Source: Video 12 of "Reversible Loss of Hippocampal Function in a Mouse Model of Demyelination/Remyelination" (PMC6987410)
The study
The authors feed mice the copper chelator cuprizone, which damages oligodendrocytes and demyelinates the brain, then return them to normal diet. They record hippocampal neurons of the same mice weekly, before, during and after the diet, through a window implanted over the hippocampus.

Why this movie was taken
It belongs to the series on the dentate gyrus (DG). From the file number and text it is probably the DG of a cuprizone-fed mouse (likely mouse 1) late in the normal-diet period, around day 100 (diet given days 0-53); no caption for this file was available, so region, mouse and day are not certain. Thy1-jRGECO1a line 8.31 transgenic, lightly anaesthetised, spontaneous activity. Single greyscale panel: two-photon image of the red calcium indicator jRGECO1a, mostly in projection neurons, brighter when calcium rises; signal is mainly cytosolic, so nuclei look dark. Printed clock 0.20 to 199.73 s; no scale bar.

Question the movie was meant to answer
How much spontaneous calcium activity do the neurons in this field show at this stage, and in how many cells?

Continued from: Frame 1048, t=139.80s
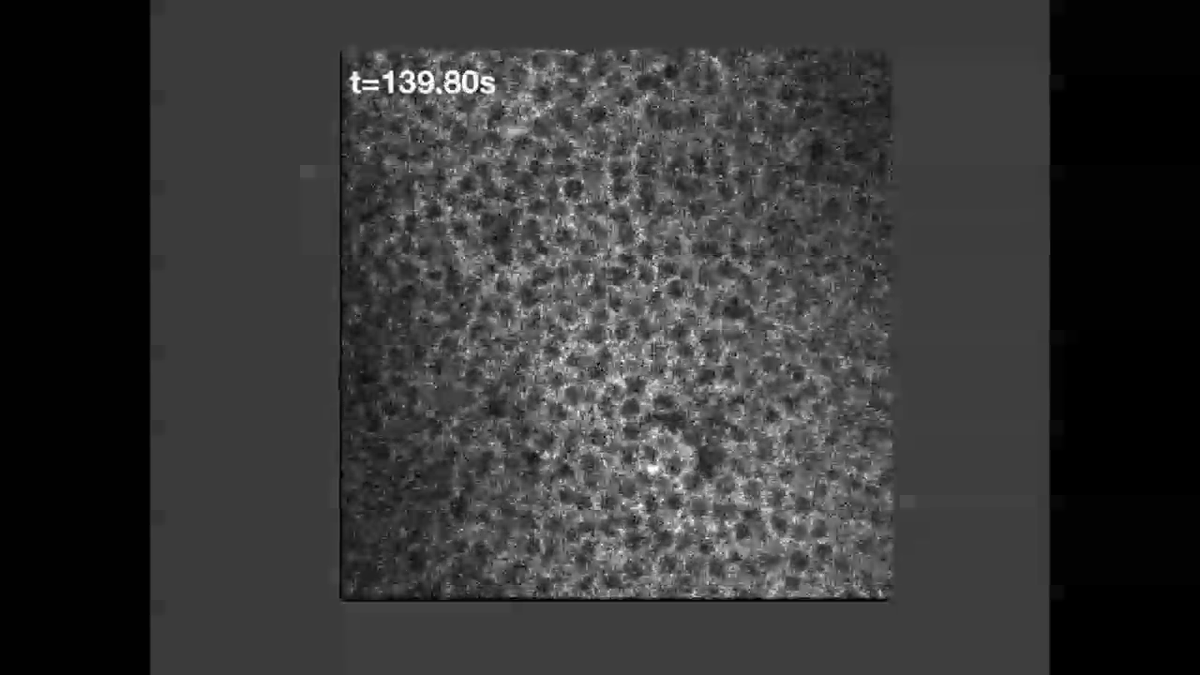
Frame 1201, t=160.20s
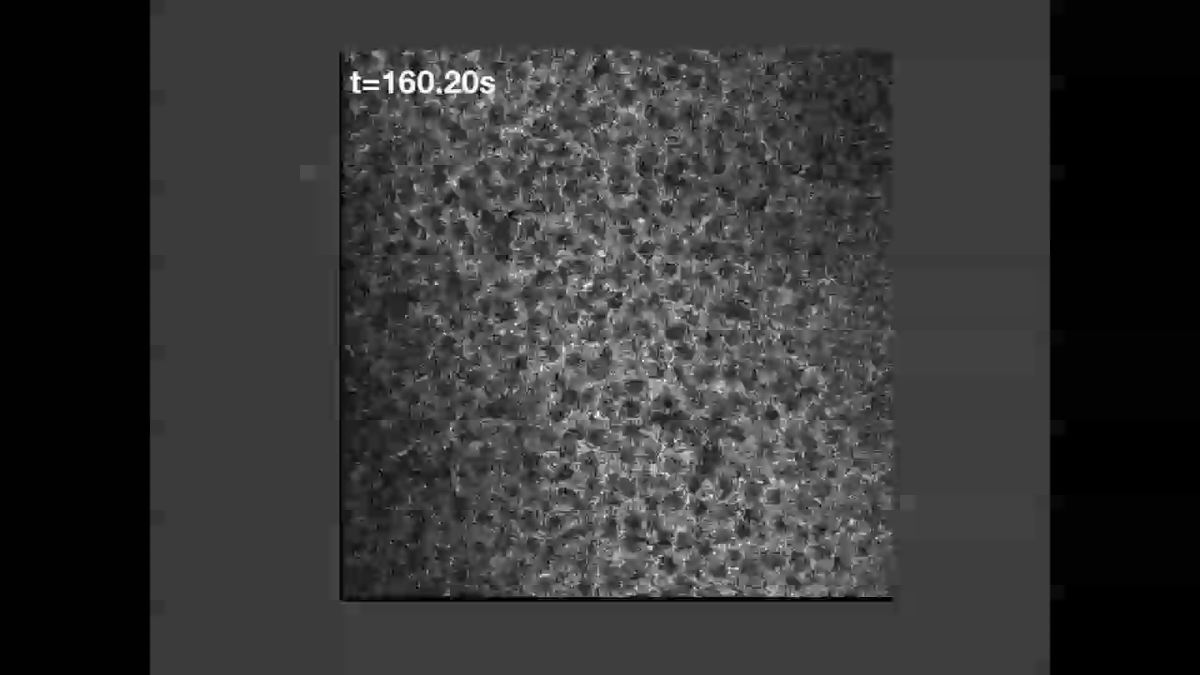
Granule cells fire in a run of isolated events from about 141 to 147 s, then activity thins out. At 141.4 s jRGECO1a brightens a compact spot near a dark gap. At about 143 s a cell near the flank lights strongly, with a short tail that could be its proximal dendrite or an adjacent rim; the same site was bright at 38 s. A vertical strip between nuclei lights at nearly the same time, far enough away to be another cell. Single cells follow at 144.5 s and 145.3 s, the second as half a ring around its nucleus, and one at the border of the field at 146.5 s.

The next stretch holds fewer events. At about 153.3 s a curved, elongated spot hugs one nucleus, probably part of a somatic rim, and the border cell lights again at 154 s. At 158 s the compact spot first seen at 115.4 s, two or three cells from a dark gap, brightens and fades over about a second.

Each rise falls as calcium is pumped and buffered away, and neighbours stay dim. No cell stands out at 150 s or now, although compression distorts the rings at 160.2 s and could hide weak events.

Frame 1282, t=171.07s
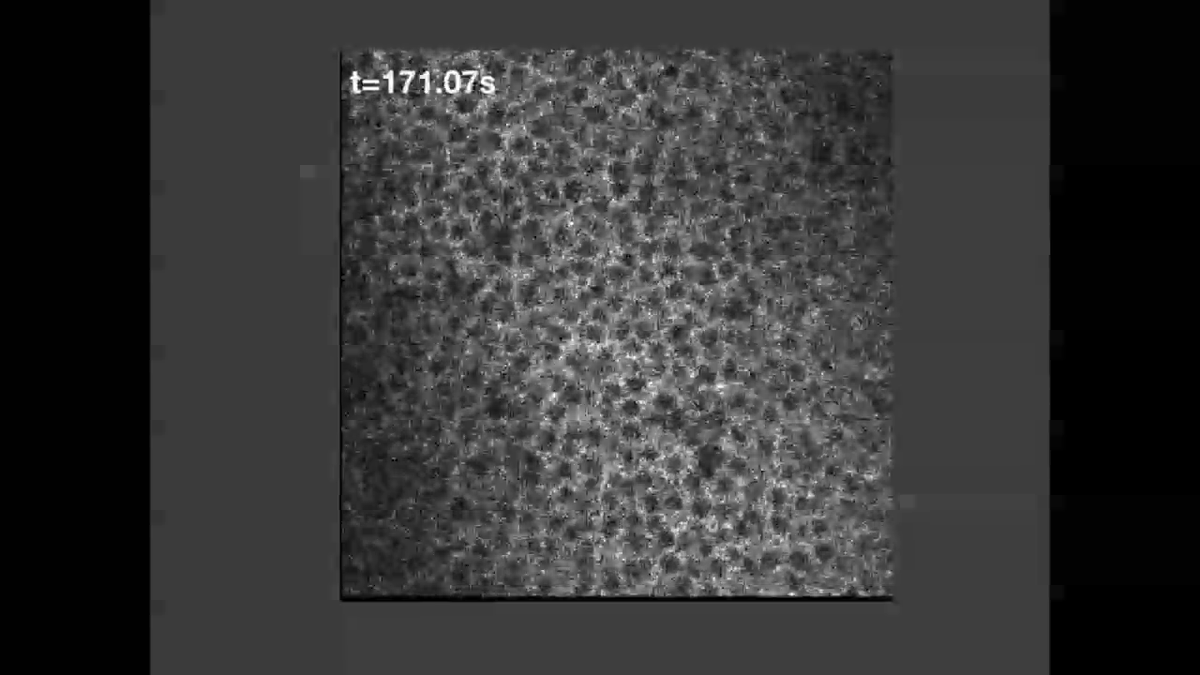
The granule cells stay mostly near rest for about 11 seconds, with only a few isolated events. The clearest comes at about 165.7 s, when jRGECO1a lights one side of a cytoplasmic rim and fades over about a second. It is the cell that brightened at 144.5 s, so this neuron is being driven again. At about 164 s a patch brightens in the dim flank, and a weaker rise at 162 s is less certain. No whole ring lights around its nucleus.

The rate has been low since about 147 s. Sparse firing through scattered cells should leave such thin stretches by chance, so they need not mean that excitability or entorhinal drive has changed.

A loose brightening of several cells in the middle of the layer now does not stand above the flicker and is too diffuse to call a group discharge. The sharper rings after 160.2 s reflect recovery from compression, not a calcium change.

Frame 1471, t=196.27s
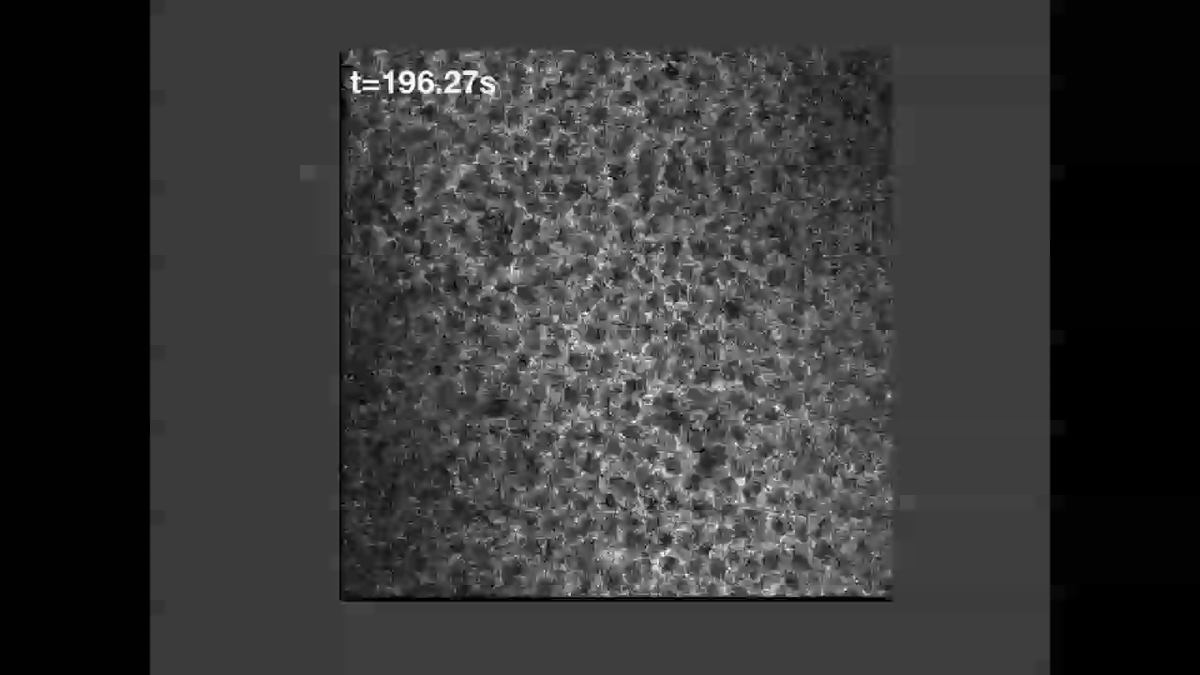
Granule cell firing picks up after the thin stretch, and again in some familiar cells. The strongest event is at about 177.5 s, when jRGECO1a lights a compact spot next to a persistent dark gap and fades over more than a second. At about 173.5 s a whole cytoplasmic ring lights around its nucleus, a clear somatic burst. A spot in the dim flank is bright at 175 s and again at 179 s, so that cell probably fired twice. At 183.7 s a partial ring brightens, with a second, smaller patch several cells away, and at 185 s a cell in the far flank lights strongly.

At about 187.8 s two curved patches, each hugging a dark nucleus, brighten a few somata apart. One is the cell that fired at 144.5 and 165.7 s. The cells between them stay dim, so shared input or chance explains the pairing better than spread.

A weaker patch lights at 194.5 s. No cell clearly stands out now, though compression blurs the rings at 196.3 s. The return of activity supports reading the quieter period as chance within sparse firing.

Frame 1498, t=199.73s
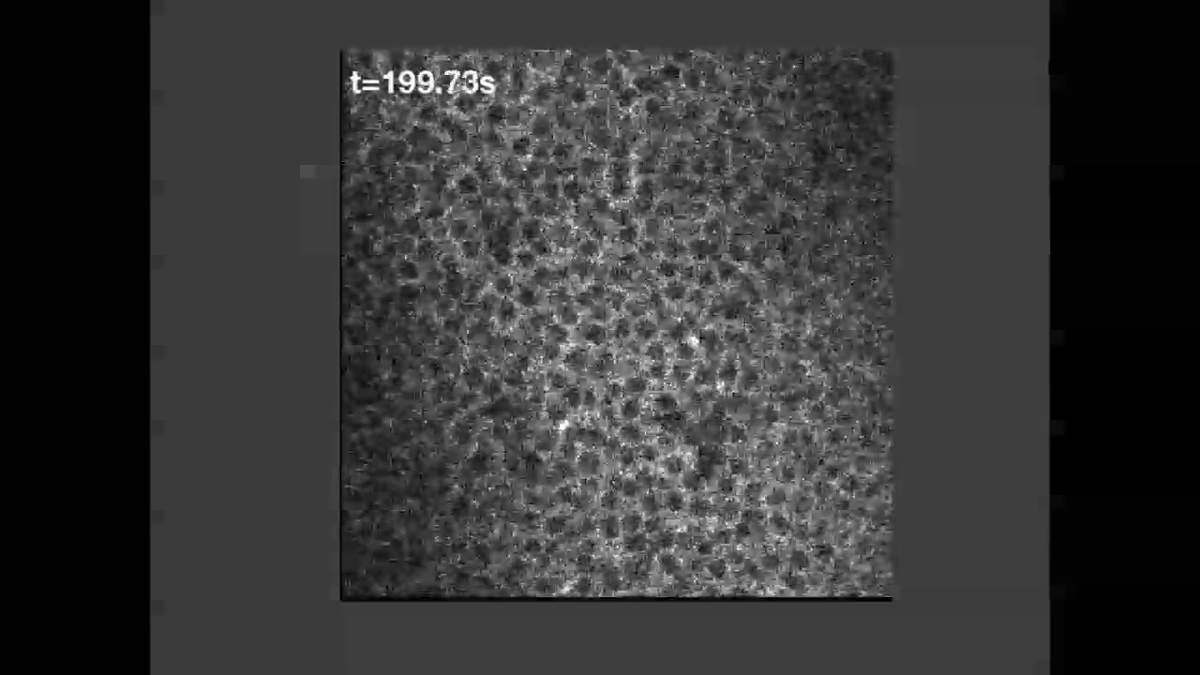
Two granule cells probably begin to fire as the recording ends. jRGECO1a brightens sharply in two compact spots several cells apart, either side of cells near a persistent dark gap; one was at baseline less than a second earlier and the other had just begun to rise. A burst could raise calcium this fast, but neither spot outlines a whole ring and the movie stops before any decay, so noise cannot be fully excluded. The cells between them stay dim.

At about 197 s part of a ring lights on the cell that fired at 42 and 54 s, and at about 199 s the spot by the dark gap that was strong at 177.5 s brightens again and fades. Both fit neurons driven more than once.

Over 200 s, roughly 50 of about 390 visible cells show at least one clear somatic transient, around 70 in all, mostly alone or a few at a time and never layer-wide. That fits a strongly inhibited dentate circuit, though anaesthesia may contribute. Weak spikes remain invisible, so this is probably a minimum, and whether remyelination shaped it requires comparison with the same mouse's other sessions.

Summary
Granule cells, probably of the dentate gyrus, pack into a honeycomb in which jRGECO1a fills their thin cytoplasm and spares the nuclei. In other work, granule cells rest at a negative potential and fire rarely but preferentially in bursts (PMC3909463), with entorhinal input exciting them and local interneurons keeping most silent. A burst opens voltage-gated channels, calcium enters and the indicator brightens until pumps and buffers restore rest.

Here scattered cells fire alone or a few at a time almost throughout. Brief small rises are present in the first seconds, and convincing transients appear from about 4.6 s. The clearest events light whole or nearly whole cytoplasmic rings, at about 37, 42, 54, 65, 88.5, 111.8, 117, 118 and 173.5 s; the largest double the ring's signal. A typical rise takes less than half a second, halves in about 0.6 s and is near baseline within two seconds. Several cells fire again later, such as the one at 65 and 88.5 s. Activity is denser around 115-119 s and thin, though not absent, from about 147 to 170 s. The resting honeycomb persists, with no layer-wide discharge, no sustained calcium rise and no recruitment of the cells around those lit rings.

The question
Spontaneous activity is sparse but steady. About 50 of roughly 390 visible cells show at least one clear somatic transient over 200 s, about 70 in all, or about 0.05 per cell per minute; around a tenth of these could be false by an inverted-signal check. Counting compact spots as well gives more sites, perhaps 90. The best evidence is the rings at 37, 65, 88.5 and 118 s. The count remains a minimum because single spikes may be undetectable and compression hides small events. The pre-diet dentate movie, probably of the same mouse, measured the same way shows a similar amount (almost 60 transients in about 40 of 340 cells), so activity here looks close to that level. The movie at 53 days of diet shows almost none, but its images are much noisier and could conceal them. One movie per stage cannot establish an effect of cuprizone or recovery.

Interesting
1. Some cells fire repeatedly: 65 and 88.5 s; 42, 54 and 197 s; 57, 70 and 123 s; 144.5, 165.7 and 187.8 s. Eleven cells give two or more clear somatic transients, where about five would be expected if events fell on cells at random. A minority may be more excitable or better driven, or simply better focused and easier to detect. Confidence is moderate. Record longer and test whether the same cells dominate in later sessions.

2. Separated cells sometimes brighten together (about 37, 103, 117 and 187.8 s) while the cells between stay dim. Overall, however, coincidences within about half a second are no more frequent than when event times are shuffled. In awake immobile mice granule cells do form sparse synchronous events linked to entorhinal activity (PMC7987346); anaesthesia or too few events may hide them here. Test with longer full-rate recordings, then silence entorhinal input.

3. Some events are compact spots or strips without a visible nucleus (24, 130, 141 and 177.5 s). Their quick rise and slower fall make most of them real, but they could be cytoplasmic caps or proximal dendrites. Those close to the dark gaps are not clearly more frequent than the share of cells there predicts. Fast volumetric imaging with a structural label would show whether the soma rises too.

